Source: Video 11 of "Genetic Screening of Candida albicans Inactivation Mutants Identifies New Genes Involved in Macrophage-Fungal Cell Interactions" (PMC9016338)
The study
The authors screen conditional gene-inactivation mutants of the fungal pathogen Candida albicans for their interaction with cultured macrophages, then make full deletion mutants of selected genes and film them with mouse or human macrophages.

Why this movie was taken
It repeats, with human cells, a mixed-culture test of one deletion mutant. Macrophages derived from human blood monocytes are unlabelled and seen in bright field. Two C. albicans strains are mixed in the same well: wild type expressing a red fluorescent protein (red) and the Δ/Δkre1 deletion mutant expressing GFP (green). KRE1 encodes a cell wall glycoprotein linked to β-glucan synthesis. Colours mark the strain, not whether a cell has been taken up. Single panel, widefield epifluorescence overlay, 40X, 37 °C, 5% CO2, 4 h in total. The 49 frames fit one image every 5 min, the interval given for the screen but not restated for this movie. No clock or scale bar in the frames.

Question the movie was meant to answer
Do human macrophages engulf the kre1 mutant and the wild type differently, and if so, when during the 4 h?

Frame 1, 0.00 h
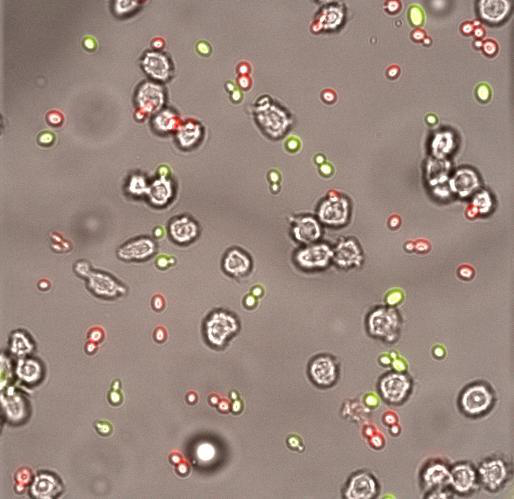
Human monocyte-derived macrophages share this well with two *C. albicans* strains competing for the same phagocytes: RFP-expressing wild type and the GFP-expressing kre1 mutant. A macrophage normally finds a yeast by random contact or by crawling and probing, binds wall mannans and β-glucans through receptors such as the mannose receptor and Dectin-1, then drives actin-based membrane around it to form a phagosome. In yeasts, Kre1 supports β-1,6-glucan, which helps anchor outer mannoproteins, so its loss could change which ligands are exposed and hence binding or uptake. The fungus can respond too: at 37 °C it commonly switches to hyphae, which can resist or escape engulfment.

At the start, both strains are abundant and mostly free, as round to oval yeasts, many with buds, so they are in a growing state; I see no clear hyphae. Most macrophages are rounded and granular, some with ruffled edges, and a few are elongated, as if spreading or migrating. Contact has already begun: several wild-type cells touch or overlap macrophages, notably in the upper-left chain, and some mutants touch others. Some of these yeasts may already be inside, but a widefield overlay cannot separate attached from engulfed cells, so no strain preference can be read yet.

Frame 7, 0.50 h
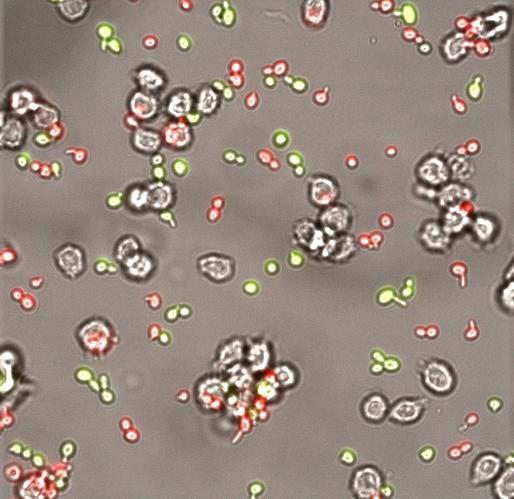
The macrophages have moved from first contacts to probable uptake, of wild type in several cells and of the mutant in at least one. One macrophage on the left meets RFP-labelled yeast by 0.08 h, rounds up around the signal by 0.17 h and still holds it at 0.50 h. That persistence fits a phagosome closing within minutes, as measured elsewhere for human macrophages and wild-type yeast (about 7 min; PMC3305454), though widefield cannot exclude tightly attached yeast. Other macrophages also show RFP within their outlines. In the cluster at the left edge, one macrophage carries GFP within its outline from 0.08 h, so probable mutant uptake is just as early. Two macrophages touching kre1 mutants at the start are gone by 0.08 h, with the mutants still free, but this says little about adhesion: in the same 5 min a granular, possibly dying cell and its attached yeasts apparently shifted about three macrophage widths while settled yeasts stayed put, so loosely attached cells were probably swept along.

That remnant comes to rest in the lower centre, where a clump of macrophages closes over its mixed yeast pile between 0.42 and 0.50 h; chemotaxis, macrophage adhesion or further drift could drive this. Meanwhile free yeasts of both strains extend narrow germ tubes, so the mutant can start filamentation. New yeasts also appear in the field, probably by settling or drifting, which makes free-cell counts unreliable as a measure of uptake.

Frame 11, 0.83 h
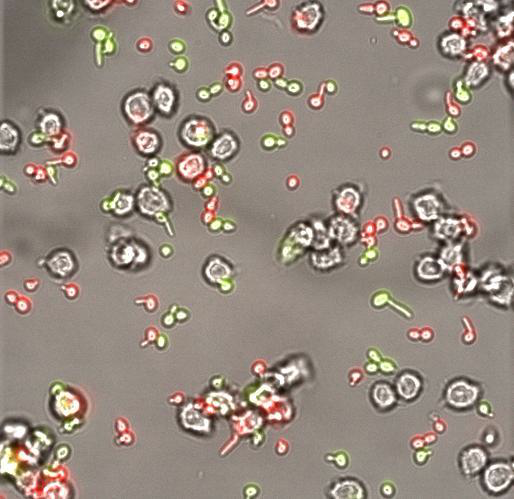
The macrophages now capture the kre1 mutant repeatedly as well as wild type. On the left, the RFP-bearing macrophage reaches a small group of mutants at 0.75 h and has GFP within its outline by 0.83 h, with others still attached outside. This capture takes about 5 to 10 min, as fast as the early wild-type one, and shows that one meal does not block another. In the central clump, a macrophage touches a mutant at about 0.58 h, holds it at its edge while it germinates, then spreads around it by 0.83 h, with GFP inside its outline. In the upper-left group, a macrophage already carrying RFP gains GFP after a mutant has sat at its border since about 0.58 h. Nearby, a macrophage stretches to a wild-type yeast at 0.58 h and has rounded up around RFP by 0.83 h, a similar pace. All fit phagocytosis.

Binding does not guarantee uptake: another macrophage keeps mutants attached throughout, one extending its germ tube outward. Perhaps ligand engagement there is too weak, or the shape or contact angle stalls cup closure. Free cells of both strains keep elongating, which may make later engulfment harder.

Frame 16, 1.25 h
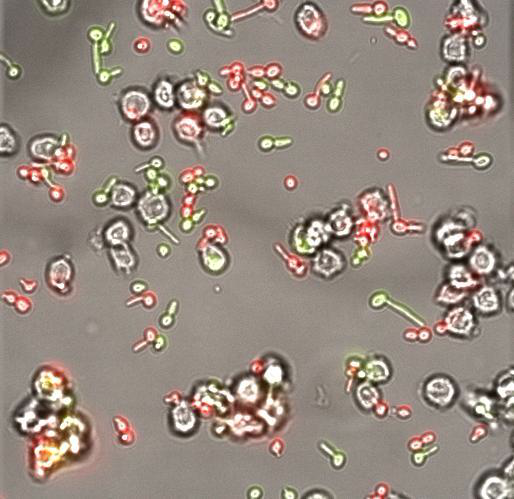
Human macrophages are still capturing both strains, and now engulf filamenting cells as well as round yeasts. On the right, a macrophage reaches the germ tube of a wild-type cell at about 1.08 h and covers the tube first, leaving the mother cell protruding at 1.25 h. This fits a phagocytic cup advancing along the filament, probably by actin growth from receptor to receptor; a closed phagosome is not shown.

The kre1 mutant is taken up too, here more slowly. A lone macrophage that had held a mutant at its lower edge since 0.67 h has GFP within its outline by 1.00 h, about 20 min after contact, and keeps it; by 1.25 h it is also touching wild-type cells. Near the lower right, one of two paired macrophages meets a mutant cluster at 0.92 h and spreads over part of it by 1.17 h, leaving other mutants outside.

Elsewhere, mutants remain attached to macrophages with tubes pointing outward, so stalling persists. Free germ tubes of both strains lengthen, and the lower-left and upper-right macrophages form compact mixed clumps, where individual uptake is unreadable. No strain preference is clear.

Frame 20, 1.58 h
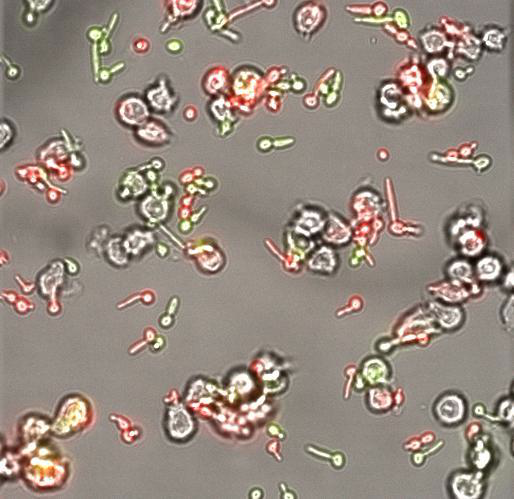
The macrophages are now actively seeking out food, and those already carrying fungus keep feeding. In the upper centre, a GFP-bearing macrophage crawls to the mixed yeast cluster by 1.42 h and covers part of its wild-type side by 1.58 h. The lone macrophage with a mutant inside spreads over a neighbouring wild-type cell at 1.33 h and shows both labels within its outline by 1.42 h. Below the right-hand column, a macrophage stretches over a wild-type pair and onto the tip of a mutant filament. The filament swings round while its mother cell stays outside, so the macrophage is probably pulling on it. The two paired macrophages at lower right now show GFP in one and RFP in the other, so mutant and wild type appear to be taken up side by side.

Another mutant shifts to a macrophage on the left between 1.33 and 1.58 h while neighbouring yeasts stay put. A fine membrane process may have reeled it in, though none is visible and drift is possible. The same macrophage's wild-type cell now protrudes on a tube, showing that RFP within an outline can be incomplete uptake. The lower-left clump loosens, releasing a macrophage with both signals. No strain preference is evident.

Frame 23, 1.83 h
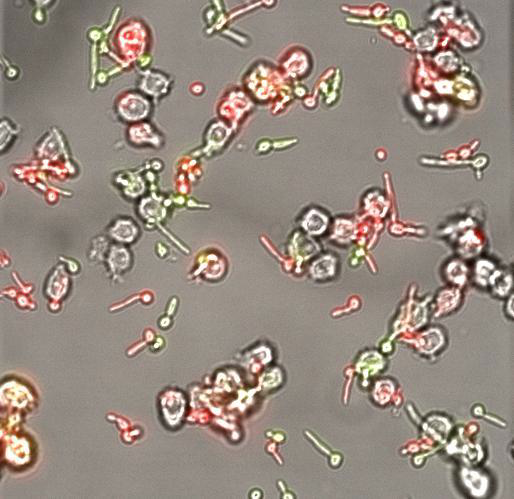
The macrophages keep hunting, and one encounter separates wild type from mutant. In the upper left, an RFP-laden macrophage crawls up to two unattached round yeasts. By 1.75 h the wild-type one is no longer visible, so it is probably covered, while a tube-bearing wild-type cell, apparently brought along by the macrophage, still protrudes from its edge. The mutant sits on a second macrophage at 1.75 h and touches both at 1.83 h, still outside. On the left, the macrophage with a protruding wild-type cell draws that cell in against its body, probably by advancing its cup along the tube, while its mutant stays attached outside. Weaker receptor engagement could explain both, but contact geometry could too, and two cases prove no preference.

In the upper centre, another RFP-bearing macrophage joins the group, and one at the opposite end extends to a mixed yeast pile, which compacts on contact by 1.83 h, as if pulled together. Uptake can also stall: on the right, a wild-type filament still sticks out between macrophages. One free mutant sprouts a second tube, so its growth continues.

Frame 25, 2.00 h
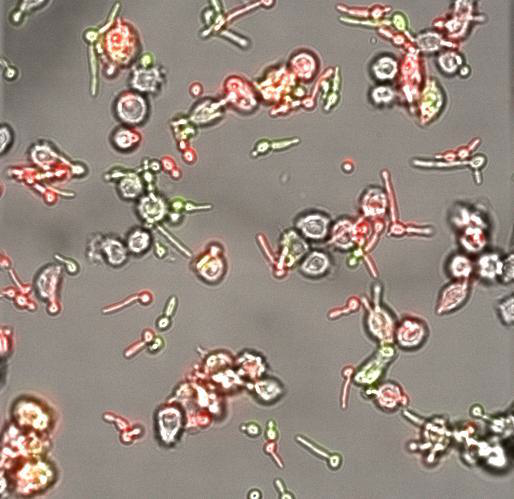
The macrophages are now completing harder meals, including a filamentous kre1 mutant. In the upper left, the RFP-laden macrophage that left a round mutant outside crawls over the neighbouring filaments. It reaches the lower mutant by 1.92 h, and by 2.00 h that cell is no longer visible outside and GFP lies within the macrophage's outline. The same phagocyte can therefore leave one mutant and take another, which points to contact geometry rather than strain alone.

On the left, the macrophage keeps its wild-type cell but its contact with the attached mutant thins to a narrow gap at 2.00 h, so adhesion to the mutant there is loose.

In the upper centre, a macrophage draws the mixed pile toward itself, leaving a wild-type pair behind, probably by actomyosin pulling on bound cells. On the right, the wild-type signal between two macrophages is now within one rounded cell, so stalled uptake has probably resumed, while the GFP-bearing macrophage below stretches onto another mutant. The upper-right clump opens, showing fungus-laden macrophages beside apparently empty ones: uptake is uneven among phagocytes.

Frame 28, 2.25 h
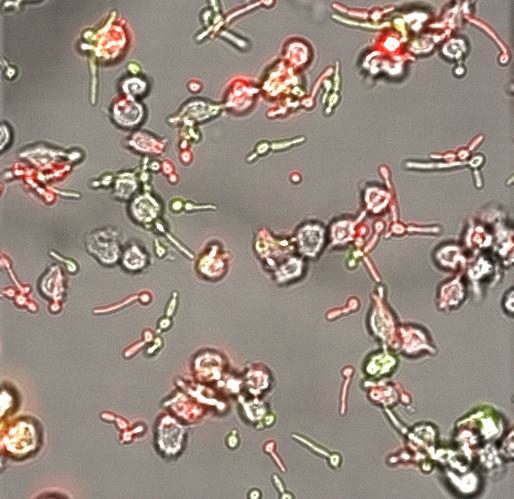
The macrophages are finishing several captures begun earlier, again of both strains. In the lower-right column, the GFP-bearing macrophage that stretched onto another mutant rounds up by 2.17 h with bright GFP and no mutant visible at that end, so a phagosome probably closed around it; a mutant at its other end stays outside. The macrophage above lengthens along its filaments and brings the wild-type and mutant tubes nearly parallel, perhaps by actomyosin pulling that aligns long prey for uptake. In the centre, macrophages close over a wild-type filament, leaving RFP and GFP within one irregular cell.

Prey mobility also decides who is met: in the lower centre, a short mutant comes loose from a wild-type cell by 2.08 h and lies against a macrophage by 2.17 h, while the wild-type cell stays put and free. In the upper left, a round mutant travels with its macrophage yet remains outside, so firm binding can precede uptake by a long time, and the macrophage that lost its mutant on the left touches it again. The upper-right macrophages, open at 2.00 h, converge on the mixed filaments, hiding individual fates.

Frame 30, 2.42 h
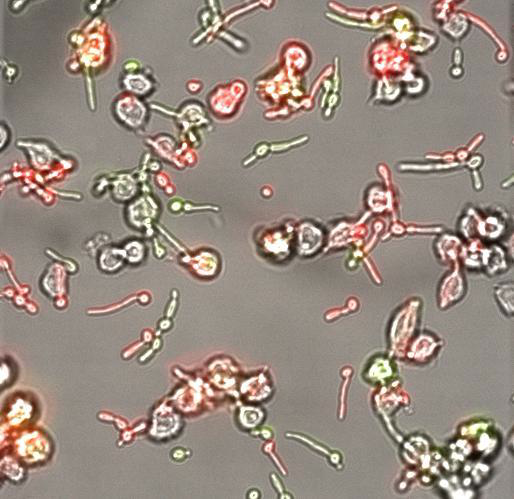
The macrophages are sorting brief contacts from lasting captures, and several contacts with the kre1 mutant prove unstable. The lower-central macrophage that touched a mutant at 2.17 h is clear of it at 2.33 h, yet by 2.42 h the mutant lies between that macrophage and the wild-type cell, touching both. In the upper right, a macrophage leaves its attached mutant and moves up to wild-type filaments. Weak adhesion could explain this, but on the left the macrophage still carrying RFP stays at its former mutant, so release is not final, and matched wild-type losses have not been counted.

Long prey can engage two phagocytes. One mutant filament joins two macrophages left of centre, and the RFP- and GFP-bearing one extends over its tip by 2.42 h, perhaps starting a cup there. In the lower-right column, an elongated macrophage stays stretched along its filaments, probably because they are too stiff to fold.

Hunting continues: one RFP-bearing macrophage reaches the wild-type cells beside the mixed pile, and another macrophage at lower left touches a branched wild-type cell.

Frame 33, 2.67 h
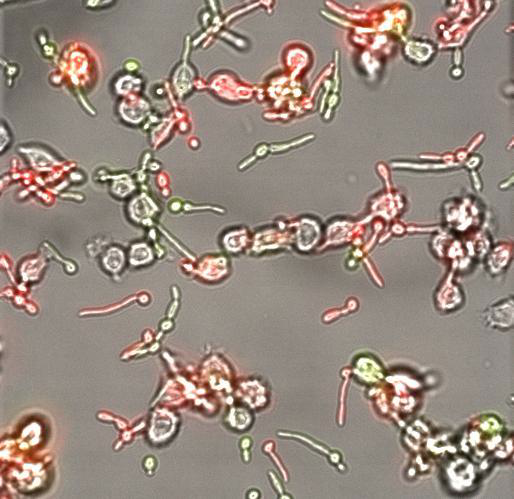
The macrophages are now reorganising around long prey they already hold. In the lower-right column, the stretched macrophage swings as one straight spindle until 2.58 h, then draws against its neighbours by 2.67 h with its far tip out of focus. This supports a stiff filament inside, tilted rather than folded, probably as the adhering cells contract. The GFP-bearing macrophage there also reaches a free wild-type filament's mother cell. At upper right, another wild-type filament swings alongside its macrophage, consistent with pulling.

Mutant contacts loosen without always breaking. In the upper left, the fungus-laden macrophage draws back from one mutant's mother cell, but a tube still joins them, while the round mutant nearby stays on its own macrophage. The left-hand macrophage slides off its mutant's mother cell to join wild-type cells, its edge still close to the mutant's tube. Yet another macrophage carries a probable mutant filament away from its neighbour, so some mutant attachments are strong. Meanwhile, a round, ungerminated wild-type yeast moves about two macrophage widths to a macrophage in the upper left; it has wandered unattached since about 2.00 h, so drift is the likely cause. These cases show no clear strain difference in adhesion.

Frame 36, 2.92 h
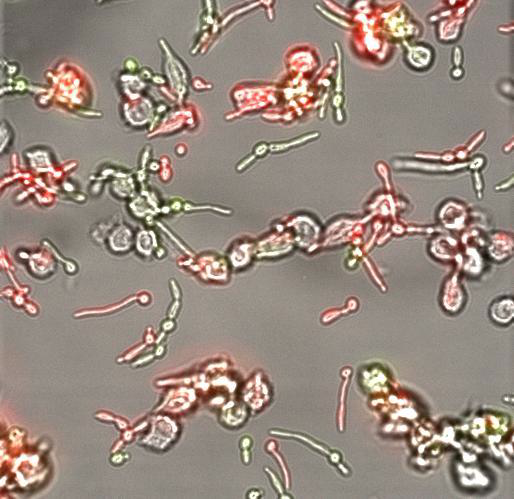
The macrophages now fail to hold wild type too, weakening the hint that brief contacts mark poor mutant adhesion. In the lower-right column, the GFP-bearing macrophage has pulled back from the wild-type filament it had reached by 2.75 h and does not regain clear contact. In the upper centre, an RFP-bearing macrophage releases a wild-type cell at its trailing end and contracts toward the mixed pile.

Mutants are meanwhile re-engaged. On the left, a macrophage lying against a short mutant filament spreads along its tube by 2.92 h, the mother cell still outside. At lower left, a small budded mutant that has drifted past several cells since about 2.00 h touches a macrophage at 2.75 h and comes to rest against the branched wild-type cell by 2.83 h. Continued drift explains this as well as dragging by the macrophage, and no uptake is visible.

The lower-right spindle-shaped macrophage stretches out again at 2.75 h, then folds alongside its neighbours, so its 2.67 h retraction was temporary. Cycles of extension and contraction around a stiff filament would explain this, and could compact the group.

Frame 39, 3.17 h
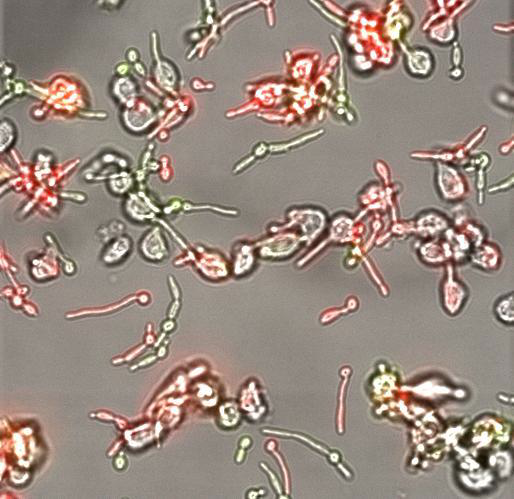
The macrophages hold long prey by shifting along it rather than enclosing it fully, but a shorter mutant filament can still be covered. On the left, the macrophage spread along the mutant's tube covers its mother cell too by 3.08 h and at 3.17 h holds the whole filament within a stretched outline, with GFP visible inside. In the central chain, by contrast, a macrophage stretched over a wild-type filament rounds up toward its neighbours, leaving a growing length of tube bare by 3.17 h, which suggests an open or frustrated cup that retracted. At lower right, the spindle-shaped macrophage swings outward from 3.00 h and is fully extended again by 3.17 h, so its folding at 2.92 h was also temporary.

Capture continues elsewhere. In the upper left, the drifting round wild-type yeast, free until 3.08 h, lies at an RFP-bearing macrophage's edge at 3.17 h. At lower left, a macrophage spreads over one arm of the branched wild-type cell and gains RFP within its outline, while the small mutant beside it stays outside; position could explain that as well as strain.

On the right, an RFP-bearing macrophage leaves its clump by 3.08 h and reaches the mixed filaments by 3.17 h. The mutant's long blurred tube has already disappeared from view, so it probably tilted rather than being engulfed.

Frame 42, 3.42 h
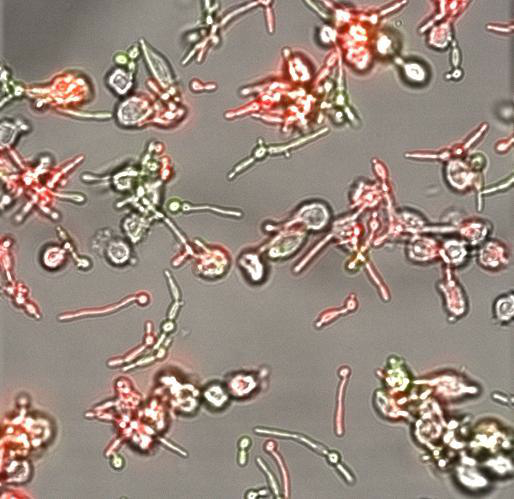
The macrophages complete one late mutant capture while most others bundle filaments without enclosing them. On the left, the macrophage that covered a short mutant filament rounds up by 3.33 h with GFP within its outline and no tube clearly protruding, so filaments short enough can still be taken in. At lower left, the clump stays stretched until 3.25 h, then reorganises by 3.33 h into a rosette with RFP-filled macrophages at its core and tubes pointing outward. Cells pulling on shared stiff prey would explain this, though a change in tilt may add to it; the small mutant stays outside at the rim. In the upper left, macrophages draw wild-type filaments into a tighter bundle, and the round wild-type yeast has left its edge by 3.25 h and lies against the mixed group below, still uncaptured.

Elsewhere, tension seems to give way. The central chain breaks as its RFP- and GFP-bearing macrophage rounds up, yet the mutant filament still links it to the group on the left. In the clump to the right, separating macrophages expose a straight tube between them.

On the right, the macrophage at the mixed filaments moves onto the mutant's mother cell by 3.42 h, its tube still outside. On the left, a macrophage rounds up around RFP while its mutant stays attached, so single contacts still show no consistent preference.

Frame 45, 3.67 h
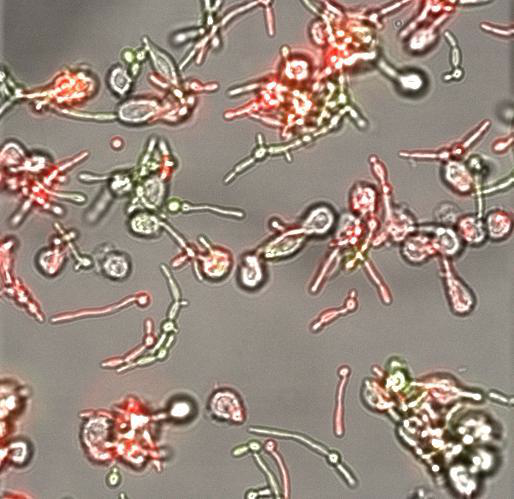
The macrophages keep pulling on stiff filaments that they cannot enclose. The spindle-shaped macrophage below the right-hand row stays extended, its body midway between a narrow neck toward its neighbours and a thin, bare tip, as if strung along the filament. In the upper centre, a neighbouring macrophage pulls into the clump and lengthens a stalk leading to a rounded, out-of-focus macrophage. Actomyosin contraction against prey too stiff to fold probably explains both.

At lower left, the stretched group compacts abruptly after 3.58 h and an RFP-bearing macrophage separates; the small mutant is still outside.

Weak contacts break for both strains. In the upper right, a macrophage withdraws from a mutant by 3.50 h. On the left, the round wild-type yeast comes loose from the mixed group by 3.58 h and drifts away. Just below, the macrophage that took in the short mutant stretches along a long mutant filament at 3.58 h, then rounds up by 3.67 h without advancing along it.

Meanwhile, the free branched mutant filament meets the upper-central clump, through tip growth, clump movement or both. Reversible adhesion still shows no clear strain preference.

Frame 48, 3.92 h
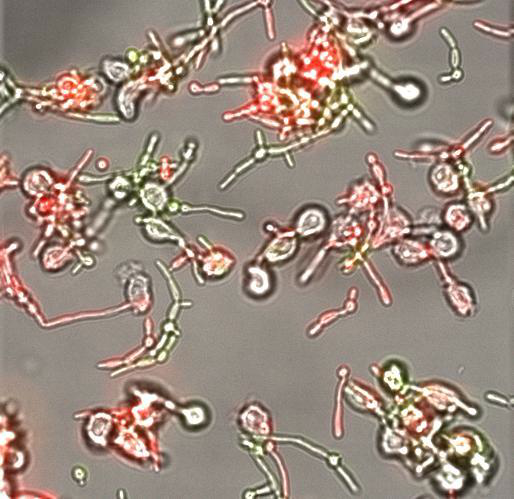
The macrophages are still hunting near the end, but most free prey is now filamentous, so they catch one part and leave the rest bare. On the left, a macrophage beside a granular remnant stretches out and reaches the wild-type filament's mother cell by 3.75 h, then spreads over it by 3.83 to 3.92 h. In the lower centre, an RFP-bearing macrophage touches a mutant filament's tip at 3.75 h, then settles where mutant and wild-type cells meet. On the right, another RFP-bearing macrophage spreads over the mutant tube, whose tip still protrudes. Previous meals therefore have not stopped feeding on either strain, although none of these captures shows closure.

Release also continues: the upper-left group contracts into a bundle and leaves behind a wild-type cell. The small mutant at lower left moves away from its clump, still uncaptured, while the loose round wild-type yeast also remains outside. Filament length and geometry probably limit uptake more obviously than strain here, but only counts could exclude a modest kre1 effect.

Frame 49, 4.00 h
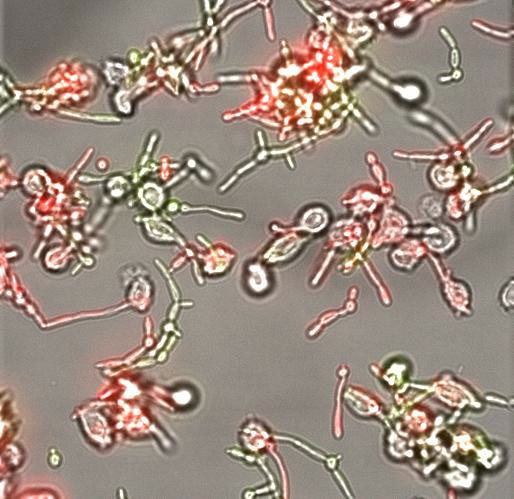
In the final five minutes, the macrophages are still pulling on shared filaments rather than finishing engulfment. At lower left, the clump loosens: its rounded left-hand macrophage spreads along a wild-type tube, other tubes splay out, and its upper edge meets the mixed filament pair, near the mutant's tip. Changing adhesion and traction on stiff hyphae probably explain this. On the right, an RFP-bearing macrophage joins its neighbour on the mutant tube, whose exposed tip swings inward, fitting a pull; above them a long blurred filament comes into view, so tilt still alters what can be seen.

In the upper left, the bundle extends back to the wild-type cell it left at 3.92 h, so that loss was temporary. The small budded mutant drifts farther away uncaptured, while the left-hand macrophage still leaves most of its wild-type filament bare.

Both strains end partly captured and partly free. I see no consistent preference or clear timing difference, but a modest kre1 effect would need counting and a test for closed phagosomes.

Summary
Human macrophages capture *C. albicans* by contact, receptor binding and actin-driven membrane advance, while the fungus filaments and becomes harder to enclose. At 0.00 h both strains were budding yeasts, mostly free. Macrophages held probable wild type and probable mutant within their outlines from about 0.08 h, and by 0.50 h yeasts of both strains had germ tubes. Further mutant captures followed by 0.83–1.00 h. From 1.08 h macrophages also advanced along filaments, and fungus-bearing cells kept hunting, several taking both strains.

From about 2.3 h, growth increasingly outpaced enclosure. Macrophages stretched along tubes, apparently pulled on them or let go, and both strains sometimes escaped contact. One short mutant filament was still taken in at 3.08–3.33 h. Several macrophages shared filaments, linking them into chains and clumps that repeatedly compacted and loosened between 2.67 and 4.00 h. Rigid hyphae and actomyosin traction probably explain this; partial engulfment of long hyphae is well known (PMC5897098). By 4.00 h many tubes of both strains protruded from clumps. I saw no clear phagosomal escape, hyphal folding or macrophage lysis.

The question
The movie answers this partly. Both strains are captured, so losing Kre1 does not prevent uptake, and probable mutant uptake is as early as that of wild type. It shows no reliable preference or difference in timing. At 0.50 h, similar shares of each label lay in macrophage areas (56% of RFP, 57% of GFP, attached cells included). RFP later looks dominant inside macrophages, but it gains on GFP at least as strongly when both strains are wild type (Supplementary Video 12), so this mainly reflects the labels. GFP dims there too, by about half over 4 h against about 40% here, while RFP does not. Individual encounters conflict: mutants were released around 2.3–2.4 h, wild type by 2.9 h. Human macrophages engulf wild type in about 7 min, and a glycosylation mutant only 1.6 min more slowly (PMC3305454), so one image every 5 min would miss such a delay. A modest kre1 effect therefore remains possible. One further caution: every frame of this recording is also deposited as the opy1 movie (Supplementary Video 10), so the identity of the GFP strain rests on the file's label.

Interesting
First, macrophages on shared hyphae behave as mechanically coupled groups, alternately extending and contracting (lower-right spindle, 2.67–3.67 h; central chain, 3.17–3.42 h). This could be cooperative handling or mutual obstruction. Coupling is fairly certain; force is inferred. Traction microscopy, myosin II inhibition and yeast-locked strains would test it.

Second, mutants can remain attached for long periods without enclosure, as on the left and upper left, yet others are taken in within 5–10 min. Binding may be sufficient while cup progression fails, perhaps through altered glucan exposure. Confidence is low because contact angle and wild-type stalling also fit. Live actin and Dectin-1 imaging, outside-only staining and a KRE1-complemented strain would separate binding from closure.

Third, a few yeasts that stay round or only budded, of both strains, drift for long periods from about 2.00 h, touching macrophages without being held, while most filamentous cells stay put. Hyphal adhesion to the substrate may anchor cells, and the drifters may be less adhesive or not viable. The drift is clear, its cause is a guess, and only a few cells show it. Viability staining and an adhesin-deficient strain would test it.

